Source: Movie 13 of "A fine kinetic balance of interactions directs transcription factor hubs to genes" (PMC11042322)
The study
The authors film live Drosophila embryos by light-sheet microscopy to study how the transcription factor Zelda, which gathers in transient local high-concentration patches called hubs, is directed to genes. They compare wild-type Zelda with mutants.

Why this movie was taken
It shows wild-type Zelda together with transcription of one gene, Antp, in late nuclear cycle 14. Gray is mNeonGreen-Zelda, tagged at its endogenous locus, which shows the nuclei and local Zelda concentration. Magenta is MCP-mCherry, which binds MS2 RNA from an Antp-MS2 reporter; a compact magenta spot inside a nucleus marks nascent Antp transcription. MCP-mCherry has no nuclear localisation signal, so diffuse magenta outside the nuclei is cytoplasmic background. Single panel, two-colour lattice light-sheet volumes (18.9 µm deep, 0.3 µm steps) about 5.5 s apart; how volumes are rendered into this view is not stated. The printed clock runs from 0:00:00 to 0:18:14.5 (h:min:s). Scale bar labelled 1 µm.

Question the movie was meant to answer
How is Zelda distributed in the nuclei over time, and how does that distribution relate to sites of Antp transcription, if any are seen?

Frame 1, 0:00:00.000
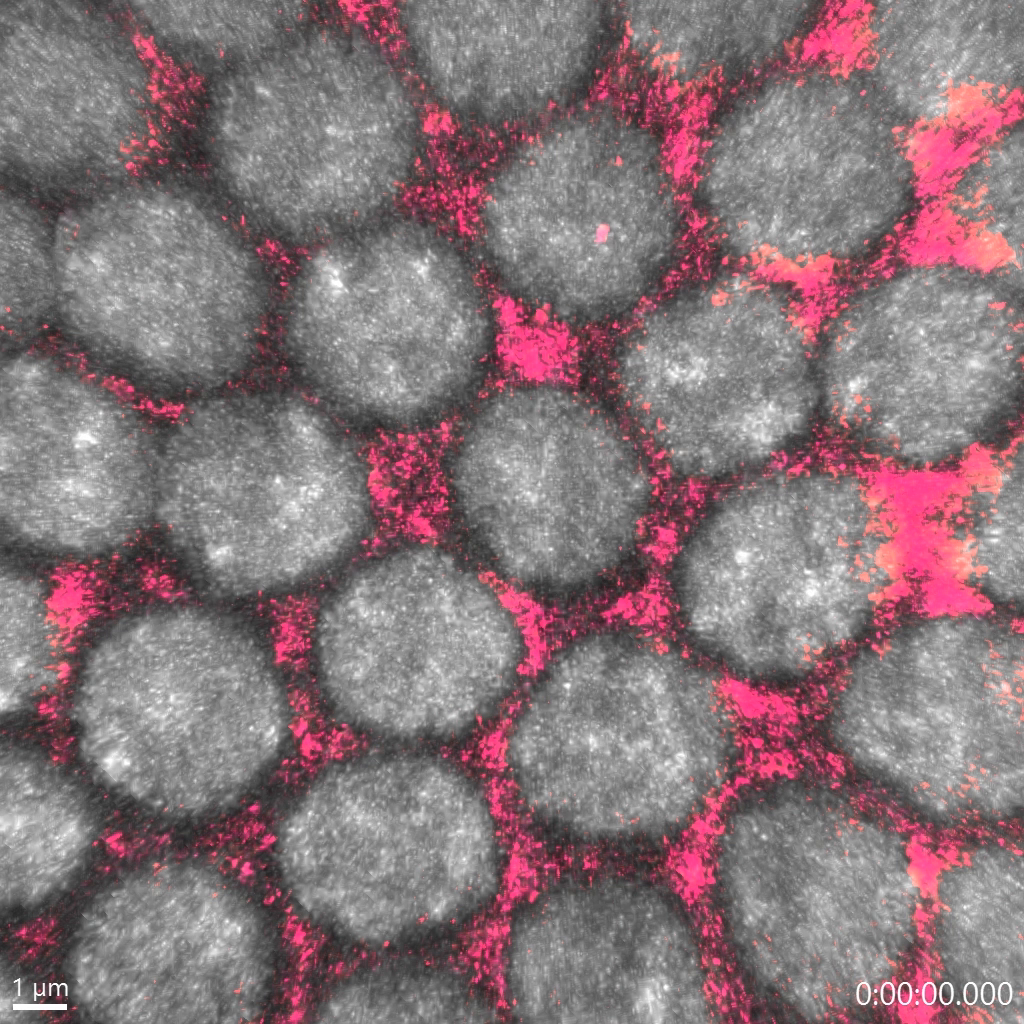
This is the surface layer of a *Drosophila* embryo in late nuclear cycle 14, when the nuclei are in a long interphase and membranes are enclosing them as cells. Zelda is a pioneer factor: from other work, it binds CAGGTA-like motifs, helps open chromatin and promotes binding by patterning factors as the zygotic genome switches on. Its binding is brief, so a hub is a local crowd of exchanging molecules rather than a fixed body. Antp is a Hox gene transcribed in a restricted band of the trunk, so not every nucleus should fire. When the reporter is transcribed, MCP gathers on its nascent MS2 RNA, and the experiment asks whether Zelda hubs accompany that activity.

At the start, the nuclei are rounded, closely packed and in interphase, retaining Zelda while unbound MCP fills the cytoplasm between them. Zelda is uneven within them: fine puncta cover a diffuse pool, and some nuclei also hold larger, brighter patches, several near the nuclear edge. One nucleus contains a compact internal MCP spot, probably an active Antp locus, with no outstanding Zelda patch obviously on it. MCP fringes along other nuclei are probably cytoplasm overlapping in the rendered depth. One time point cannot show how long hubs last or whether they visit this locus.

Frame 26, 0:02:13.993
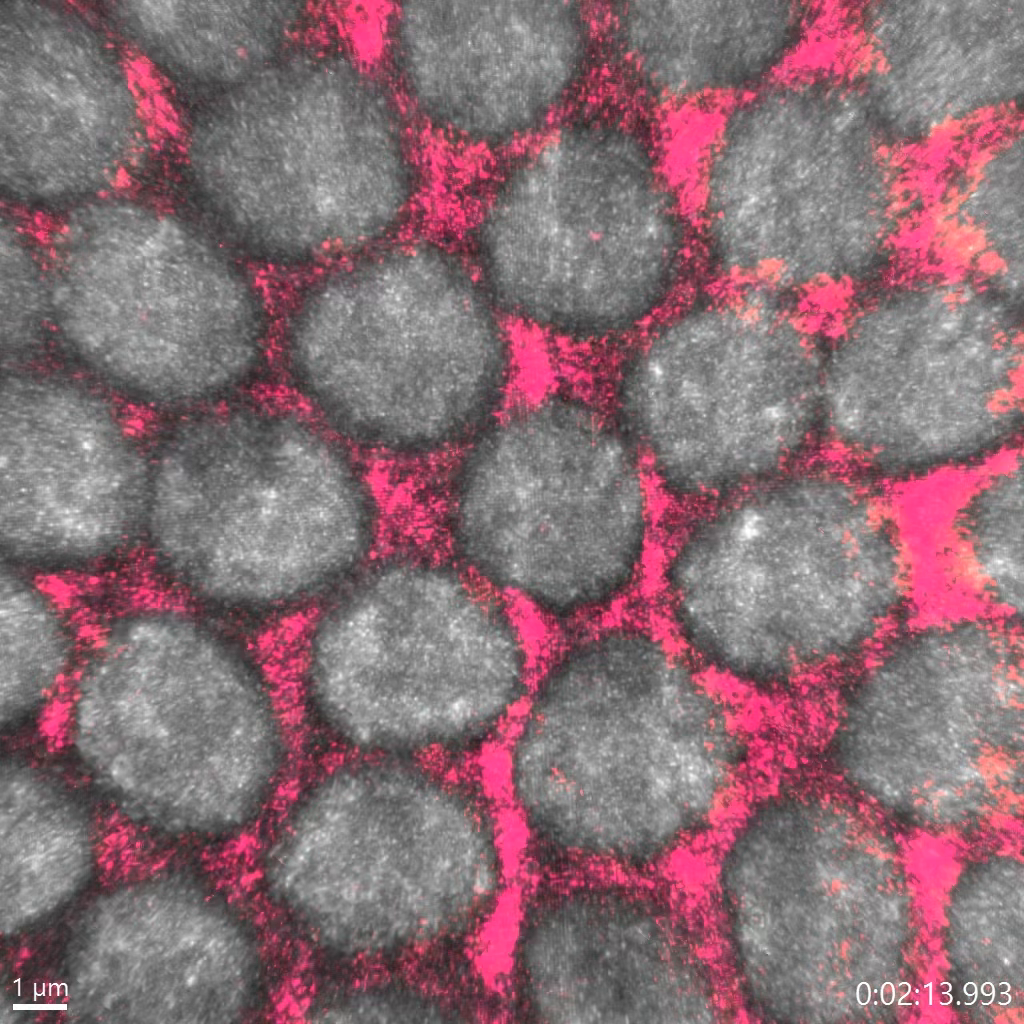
Zelda keeps redistributing inside nuclei that stay in interphase and hold their places. The brightest starting patches, near the edges of several nuclei, have mostly faded. One nucleus lost its conspicuous pair within about 20 s, while the central nucleus, just below the first active one, builds a strong hub from about 0:20 that recurs in a similar place to about 1:58 and is gone by the end. The diffuse pool and fine puncta remain, so Zelda is probably regrouping within nuclei rather than leaving them. That fits brief binding and exchange, although chromatin motion or nuclear rotation could also carry a hub into or out of view.

The MCP spot seen at the start stays in the same nucleus at a similar internal position, but it is mostly lost from about 1:31 to 2:08 and ends smaller and fainter. This probably means fewer nascent Antp RNAs at that locus, though bleaching or a depth change could also dim it. The central nucleus gains its own weak spot, hinted at 1:36 and visible at 1:52–1:58 and 2:08, below the recurring hub and about 1 µm from its brightest part. It is a candidate second active locus, with Zelda patches nearby but none stably on it.

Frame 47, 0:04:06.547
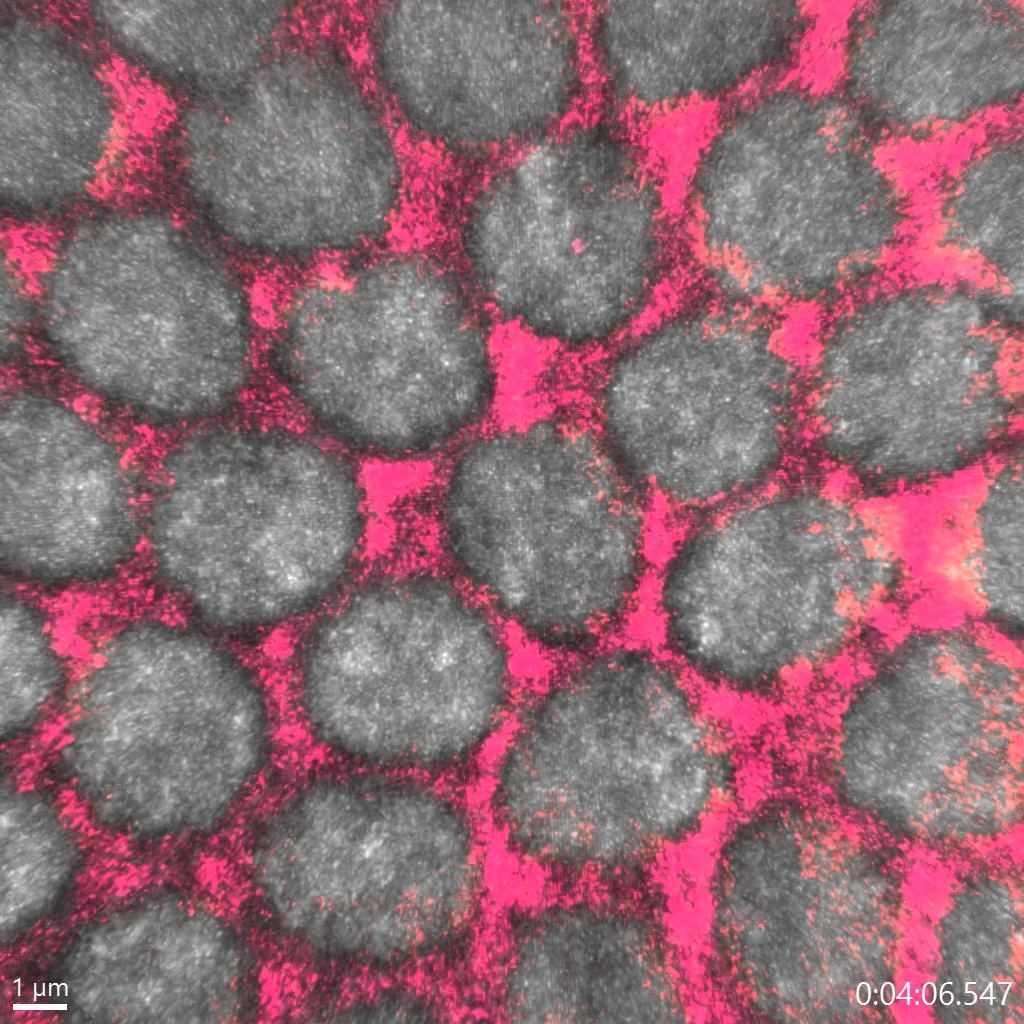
Transcription at the first Antp locus probably continues through an intermittent phase and then strengthens. Its MCP spot is weak or undetectable until about 3:18, clear at 3:24–3:34, missing again near 3:50 and strong from 3:56 to the end. Recovery argues against bleaching as the cause of the earlier dimming; renewed polymerase loading would rebuild nascent RNA over tens of seconds, but a return within one 5 s volume is more likely the locus moving in depth. The central nucleus's weak spot recurs at several times between 2:30 and 3:50 at the same internal position, clearest at 3:24, so this second locus is probably active, although the spot is not clear at the end.

Zelda hubs keep changing faster than the nuclei move. The nucleus right of and below the central one loses its bright patch by about 2:52, then gains a cluster near its opposite edge, weaker at 3:45 and compact again at the end. The first locus's recovered spot has no outstanding Zelda patch centred on it. In the central nucleus a small Zelda patch lies beside the spot at 3:07 and fades within a few volumes, so any enrichment at Antp is probably small or brief rather than a large, stable hub.

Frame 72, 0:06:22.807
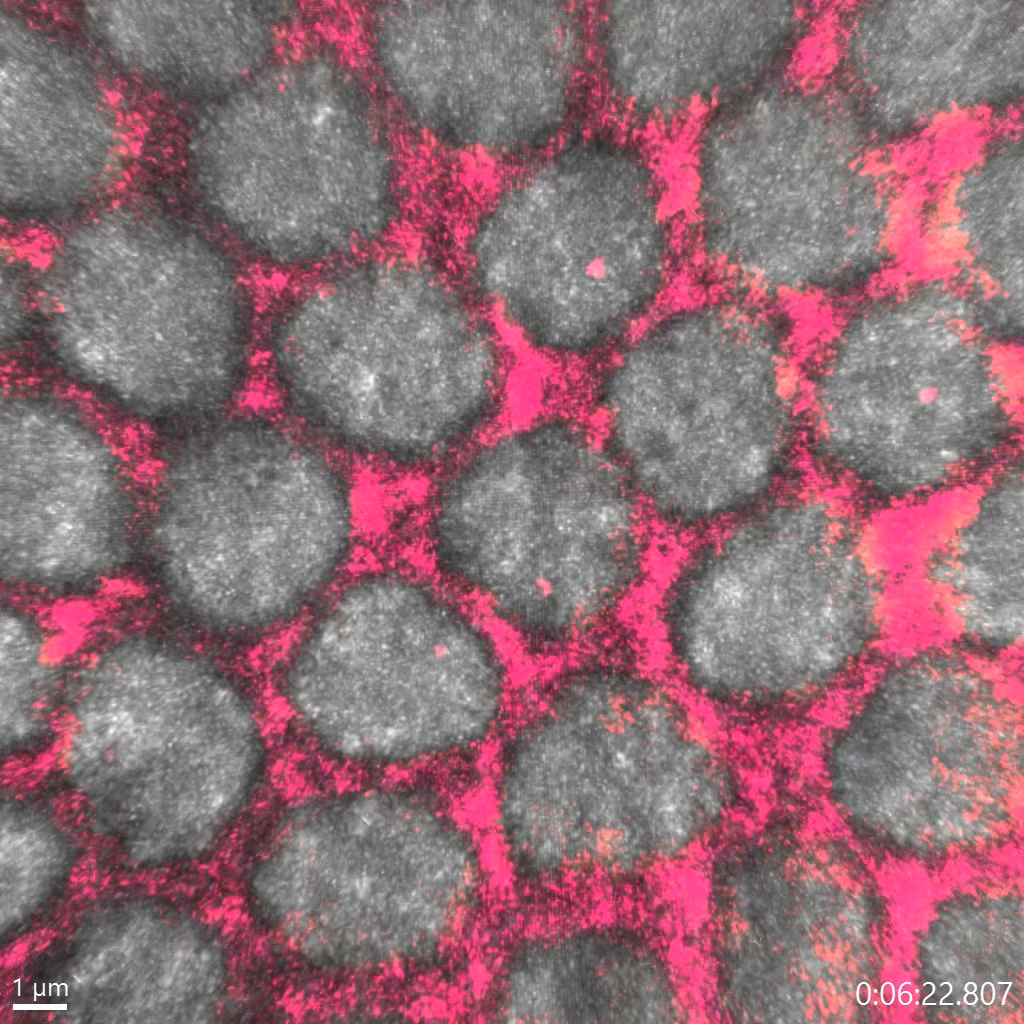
Antp transcription is spreading to more nuclei, probably as patterning inputs allow separate loci to start firing. The first locus stays active, dimming briefly near 4:33 and recovering. The central nucleus below it is now a convincing second site: its spot strengthens from about 4:50, is hard to find from about 6:01 to 6:17, then returns, which fits a fluctuating polymerase load or movement in depth. A nucleus to the right shows a spot from about 5:11 that is clear at the end. A weaker spot in the nucleus below and left of the central one, faint by 5:06, clear at 5:39 and seen again now, is a candidate fourth.

Zelda hubs turn over faster than these transcription sites. One nucleus shows a strong cluster at 4:28 that is gone by 4:50, and its neighbour forms several near 5:39 that largely disperse by 6:23. As the central locus brightens, small Zelda patches touch its spot at 4:55–5:06 and are no longer outstanding by 5:17. Such a passing contact could help transcription start, but here it could also be chance. None of the MCP spots carries an outstanding, lasting Zelda patch, though the overlaid MCP signal could mask small enrichments. Large hubs therefore do not simply mark active Antp.

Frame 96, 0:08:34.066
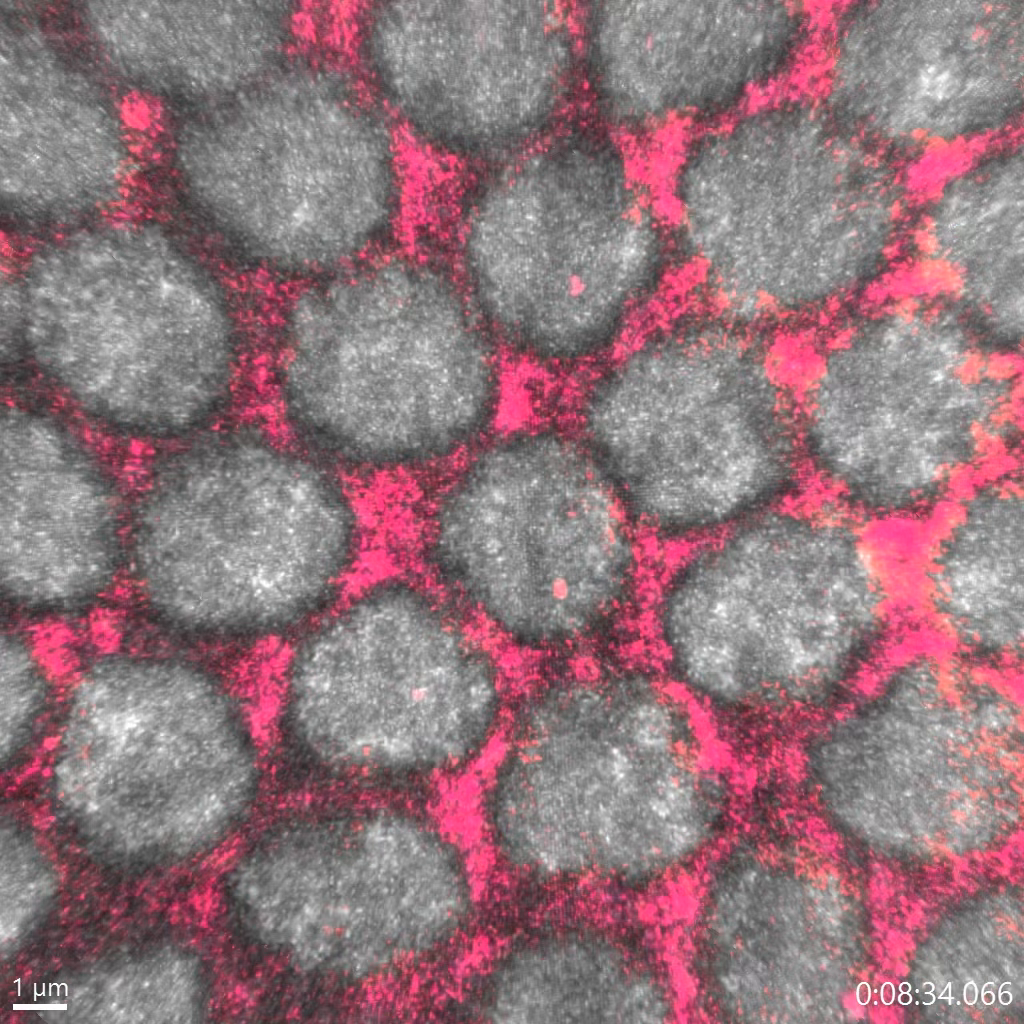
Antp transcription is now sustained at three loci but falling at a fourth, so each nucleus probably regulates its locus independently. The first locus keeps its MCP spot throughout. The central nucleus's spot is weak at 6:44, strong from 7:06 to 7:50, smaller at 8:12 and strong again at the end, probably because polymerase loading fluctuates. The nucleus below and left of it keeps a weaker spot in a similar place, so that candidate is now a convincing active site. The right-hand nucleus's spot fades after about 7:23, shows again at 8:12 and is not clear at the end; weaker firing or movement in depth could explain this. Two more nuclei, the one above the first and its left neighbour, each show a small spot at 8:18, and the left neighbour does so again at 8:29, making them candidate new sites.

Zelda hubs still come and go on a shorter timescale. The nucleus right of and below the central one builds a strong cluster near its edge by 7:06 that largely disperses by 7:50, yet it shows no convincing Antp spot. A Zelda patch touches the right-hand nucleus's spot at 6:44 only briefly. The persistent MCP spots still lack an outstanding, lasting Zelda patch, so any enrichment there is probably small or short-lived.

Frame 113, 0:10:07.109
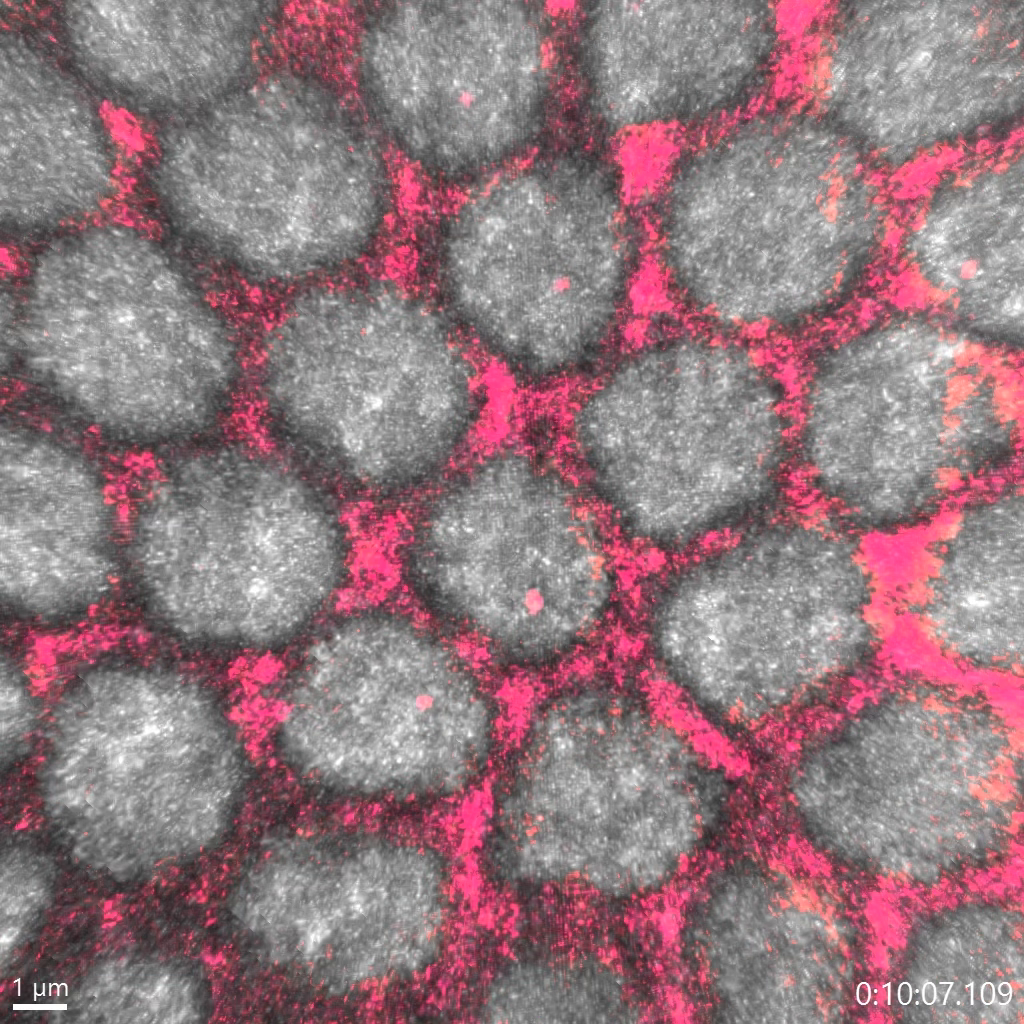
Antp transcription is recruiting further nuclei while the three established loci stay active, which suggests that the inputs permitting transcription are reaching more cells but each locus starts at its own time. The nucleus above the first active one regains a compact MCP spot, seen at 9:39 and 9:50 and clear at the end. Its left neighbour also shows a spot repeatedly in the same internal place, at 8:39, 9:01, 9:17 and 9:50, though it is often missing in the next volume. A nucleus at the far right has a spot from about 9:01 that recurs to the end, so it is convincing. The central locus weakens by 9:34 and then rebuilds its spot by 10:07, consistent with renewed polymerase loading, while the spot below and left of it has become easier to see. Spots that vanish and return within 5–10 s are more likely loci near the detection limit or moving in depth than true pauses.

Zelda keeps regrouping in nuclei without clear Antp spots. The nucleus right of and below the central one concentrates it at one side by 9:34 and at the opposite edge by 9:50, then largely disperses it. In the central nucleus, a bright Zelda patch at 9:01–9:06 lies well away from the MCP spot. Large hubs therefore still do not track Antp firing, although small or brief contacts could be missed.

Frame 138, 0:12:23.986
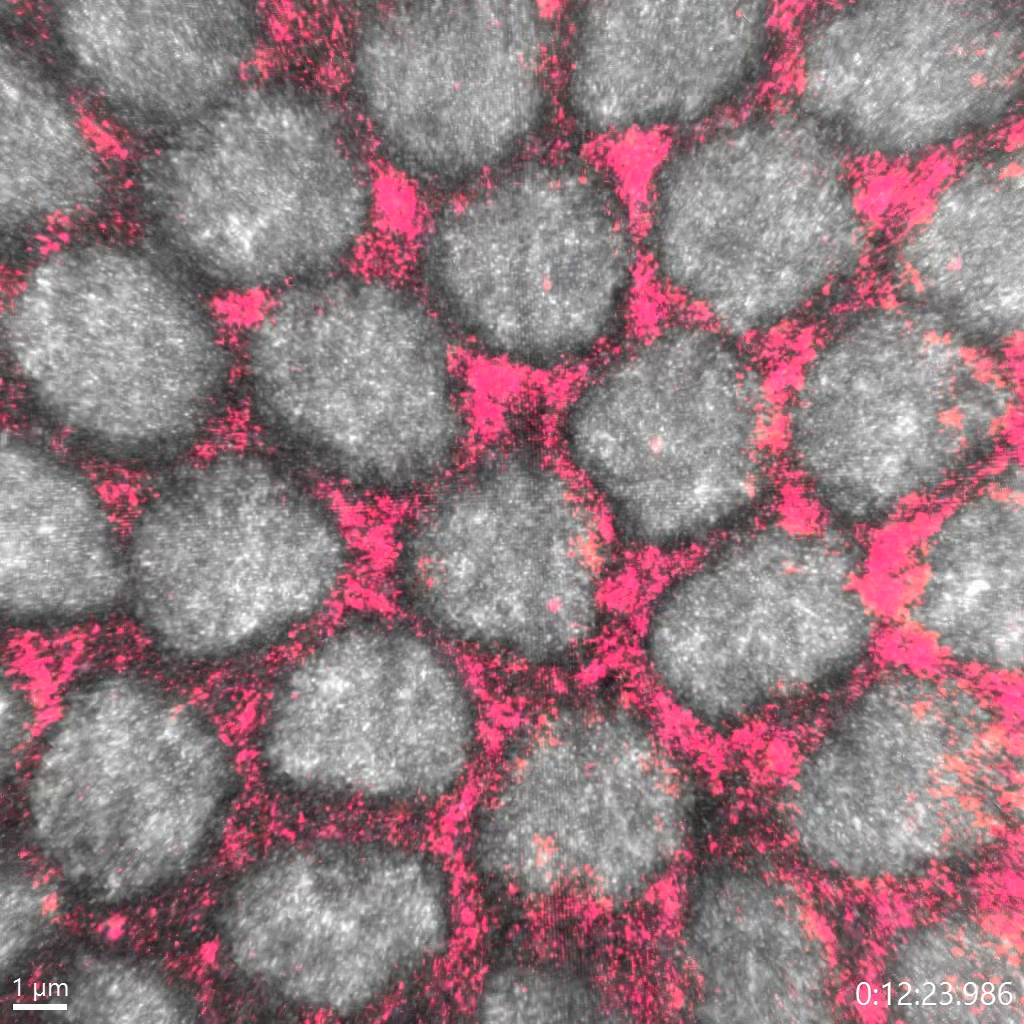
Antp output falls at several active loci, although the nuclei remain in interphase. The nucleus below and left of the central one keeps its MCP spot to about 10:56, then shows only faint traces at 11:13 and 11:35. The first locus is steady to about 11:51 and then weakens, and the central one fluctuates and ends smaller. The far-right nucleus's spot recurs through about 11:40 but ends weak. The nucleus above the first and its left neighbour flicker on and off and show nothing clear at 12:24. Meanwhile a new site appears in the nucleus between the central and right-hand ones: hinted at 10:40, 11:07 and 11:46, its spot is clear from 12:13 to the end. The right-hand nucleus itself stays without a convincing spot. Such unsynchronised changes fit independent firing, perhaps with fewer polymerases loading at the older loci, though bleaching or depth could contribute to the dimming.

The newly active nucleus also holds the most persistent Zelda hub so far: a strong patch returns near its lower edge in most volumes from about 10:12. It lies about 1 µm from the Antp spot, so a recurring hub and an active locus occupy separate places in one nucleus. Elsewhere Zelda still regroups on different sides. In the nucleus right of and below the central one, a broad, irregular MCP patch near 10:50 is probably cytoplasmic overlap rather than a transcription site.

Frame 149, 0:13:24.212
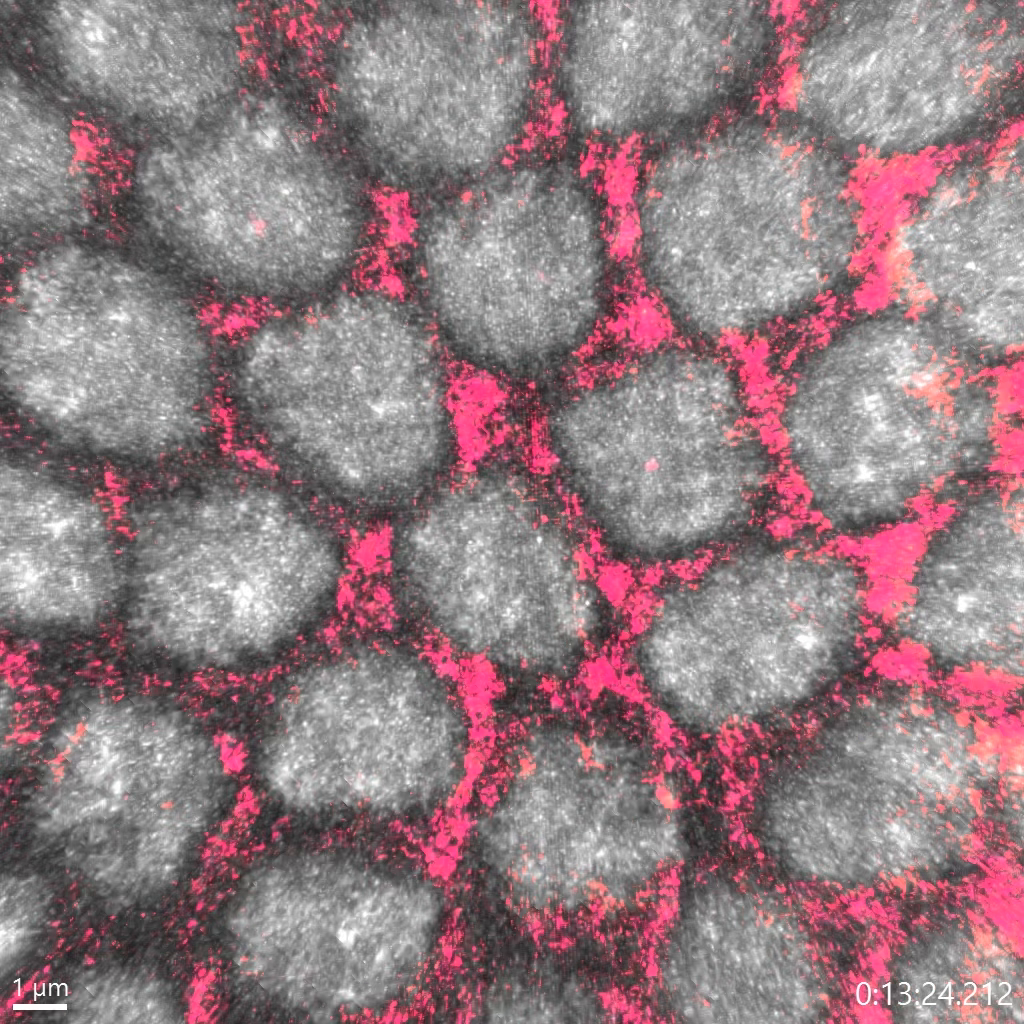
Antp firing now diverges between neighbouring nuclei. The central nucleus's locus dims or pauses: its MCP spot is clear at 12:35, faint by 12:46 and not convincing from 12:51 onward, as expected if polymerase loading stops and nascent RNAs are released. The first locus also weakens, is lost from about 12:35 to 12:51, and returns from 12:57 to 13:13 before fading again. The nucleus between the central and right-hand ones stays active: its spot is strong near 12:40, missing at 13:02, back at 13:08 and present at 13:24. A gap of one 5 s volume is too short for nascent RNA to be cleared and rebuilt, so the locus probably moved in depth. The left neighbour of the nucleus above the first regains the spot it showed earlier, at 12:35 and then steadily from 13:13. The far-right nucleus peaks again near 12:35 and is then hidden by overlapping cytoplasm.

Most large Zelda hubs stand out for only one or two volumes, about 5–10 s. In the central nucleus, a bright hub at 12:35 lies well away from the MCP spot and fades by 13:02; another is strong at 13:13, when no spot is detectable. In the first nucleus, a hub at 13:13 lies about 0.6 µm from the spot and is gone in the next volume. A large hub therefore neither requires nor immediately produces Antp firing.

